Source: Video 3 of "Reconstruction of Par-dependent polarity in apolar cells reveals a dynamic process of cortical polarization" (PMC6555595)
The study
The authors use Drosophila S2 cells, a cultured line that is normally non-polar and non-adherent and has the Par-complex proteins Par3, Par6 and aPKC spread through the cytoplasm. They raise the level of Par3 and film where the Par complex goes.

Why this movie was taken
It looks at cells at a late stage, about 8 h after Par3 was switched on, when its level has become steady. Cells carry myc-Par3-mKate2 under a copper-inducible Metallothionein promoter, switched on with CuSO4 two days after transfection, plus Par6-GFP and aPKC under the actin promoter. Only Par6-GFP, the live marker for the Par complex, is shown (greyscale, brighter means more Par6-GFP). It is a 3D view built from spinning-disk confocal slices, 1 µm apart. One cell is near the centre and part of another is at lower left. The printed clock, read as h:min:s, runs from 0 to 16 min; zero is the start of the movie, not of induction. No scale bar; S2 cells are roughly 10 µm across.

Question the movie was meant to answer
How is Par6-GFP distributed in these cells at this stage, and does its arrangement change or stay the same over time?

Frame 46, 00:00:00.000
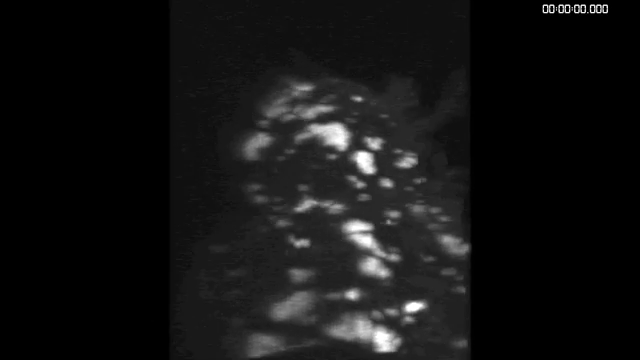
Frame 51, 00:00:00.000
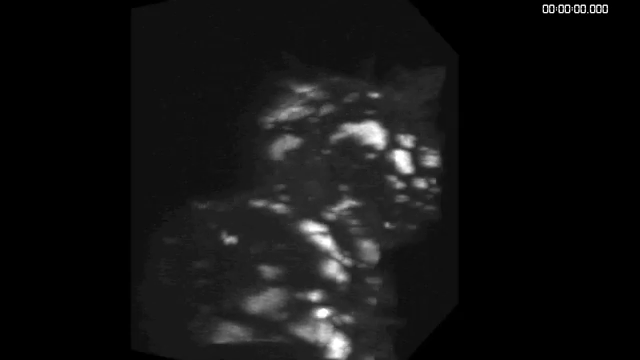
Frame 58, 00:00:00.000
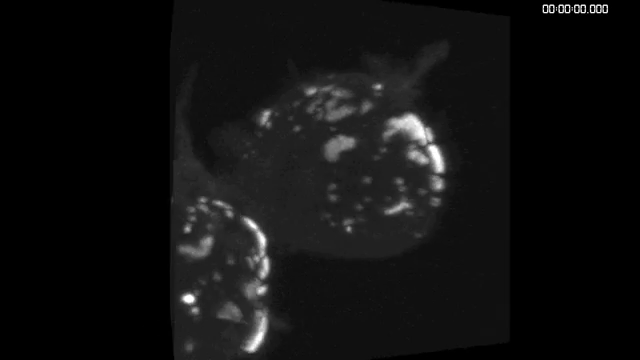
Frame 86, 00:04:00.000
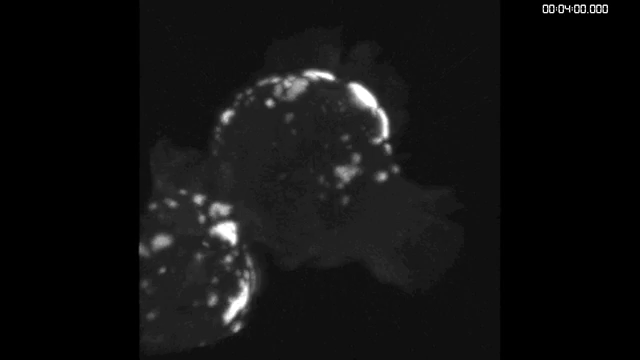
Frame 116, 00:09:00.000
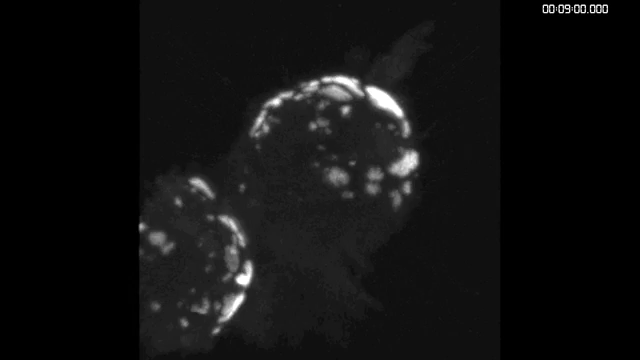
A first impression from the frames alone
The island population contracts into a tight cap by about 3 min and then spreads out again. Seen: at 0 min islands and dots are scattered over much of the cell; at 2-3 min most are gathered on the upper far shoulder and the rest is nearly empty; by 5-7 min a chain reaches down the shoulder facing the neighbour and dots reappear lower on the flank. The notes describe drift and broadening but not a contraction followed by expansion. Inference: this could be one pulse of cortical flow gathering and then releasing the islands. Known from other systems: actomyosin flow can transport cortical PAR clusters. Rolling of the cell could produce part of it, and only one cycle is seen.

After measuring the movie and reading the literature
Polarity patches briefly bunch up, then spread
In one fly cell made to polarise, filmed once a minute, the patches of polarity protein looked gathered into a tighter cap for about two minutes and then spread wider; rolling of the cell did not reproduce the tight stage, but could explain much of the spreading.

What could not be tested: there is no 3D view between 0 and 16 min, no actin or myosin signal, no membrane landmark, and sampling is once a minute. This is one event in one cell, with no clear repeat in 3 other movies.

S2 cells forced to make Par3 gather the Par complex into islands on one side. The first reader saw this cap tighten by 3 min and then loosen, and suggested a pulse of cortical flow.

In projection the change is there. Measured from the cap's own centre, 90% of island signal lay within 80 deg of the pole at 0 min, 61-65 deg at 2-3 min and 90 deg at 5 min, and then stayed wide. Three thresholds agree, though the 3-min value is fragile. Total signal was roughly constant while the outer zone lost three quarters of its signal and regained it. Two measures agree less well: the median is tightest at 4 min, and a rim-only profile at 1 min.

The obvious artefact is rolling. Turntable views at 0 min let me rebuild the islands in 3D. None of 1500 orientations of that fixed pattern was as narrow as the 2-min image (minimum 72 deg against 63). So rolling alone probably does not give the tight stage. But the wide images from 5 min fall inside the rigid range, so the spreading half could be largely rolling; only a net widening of the 3D outer edge between 0 and 16 min (69 to 102 deg) speaks for real spreading. The 3D centroid at 0 min is already as polarised as the projections at 2-4 min. Image matching could not separate true from decoy models.

Flow is untested. The paper reports no significant effect of Y27632 (data not shown) and no directional movement at steady state. I favour an irregular fluctuation of cap width in a rolling, protruding cell. Video 2 shows non-periodic swings of similar size, its clearest dip coinciding with neighbour contact; Video 1 shows gathering without release.

The paper prints 0-3 min as Fig 7B but plots no cap width in Figs 5-7. The two islands it arrows lie on opposite faces of the cell at 0 min, so their apparent separation could partly be rolling. The nearest opened work is coalescence and spreading of aPKC patches in dividing neuroblasts, locked to mitosis.

Follow-up: surface tracking of full stacks at 5-10 s intervals with a myosin marker and an inert membrane landmark.

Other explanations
1. Rolling of the whole cell as the only cause. About 20%. FOR: the axis turns about 38 deg in plane, the cell moves about 40 px and protrudes; every image except 2-3 min lies within the rigid range. AGAINST: 0 of 1500 orientations match the 2-min width. Image matching cannot decide: best rigid correlation at 2 min is 0.74 for the true model and 0.72-0.77 for decoys.

2. One pulse of contractile cortical flow (first reader). About 12%. FOR: minutes time scale, roughly conserved signal, neuroblast precedent. AGAINST: the authors report no directional movement at steady state and no significant effect of Y27632 (data not shown), though they do not exclude Y27632-insensitive myosin; no second cycle in 16 min.

3. Cell shape change: protrusion of the island-free side and rounding of the body. About 13%. FOR: broad sheet at 2-4 min; hand-fitted radius 96>100>87. AGAINST: radius changes only about 10% while the angle goes 80>61>90. It breaks the sphere assumption of the rolling test.

4. Dissolving and re-forming islands, display scaling or saturation. About 5%. FOR: total signal varies 298-353 at 0-5 min and jumps to 490 at 6 min. AGAINST: three thresholds agree and the inner zone gains what the outer loses.

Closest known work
Nearest, opened: PMC6524966 (Oon and Prehoda 2019). aPKC patches in dividing neuroblasts coalesce into a cap and later spread again, each within minutes, by actin-dependent flow. Same: patches gather, then spread. Different: tied to mitosis and actin-tested; here no division is seen in 16 min and nothing is perturbed.
PMC8641948 (opened): interphase actomyosin pulses in neuroblasts while aPKC is cytoplasmic; no cortical Par patches at that stage.
PMC8174105 (opened): membrane features gather and disperse through mitosis; uncoordinated in interphase.
PMC6555595 (source, opened): island movement, fusion, fission; denies directional movement.
Search results only, not opened: PMC10238861, PMC5583741, PMC7211019.
Left as new: one transient narrowing of the cap in one Par3-induced S2 cell with no division seen. None of 5 searches found it reported.

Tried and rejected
Automatic segmentation leaked into the neighbour and protrusions; replaced by hand circles.
Rim-only profile: narrowest 90% arc at 1 min (144 at 0, 64 at 1, 86, 106, 128, then 212 at 5 min); agrees on narrowing and widening but not on a 2-3 min minimum.
Rigid image registration: not discriminating.
Video 2 periodicity: none (autocorrelation 0.59 at 1 min, 0.21 at 2, slightly negative after). The dip near 3:00 was not accepted because of neighbour contact and masking.
Single-island tracking through 1-min steps was not trusted and not used.

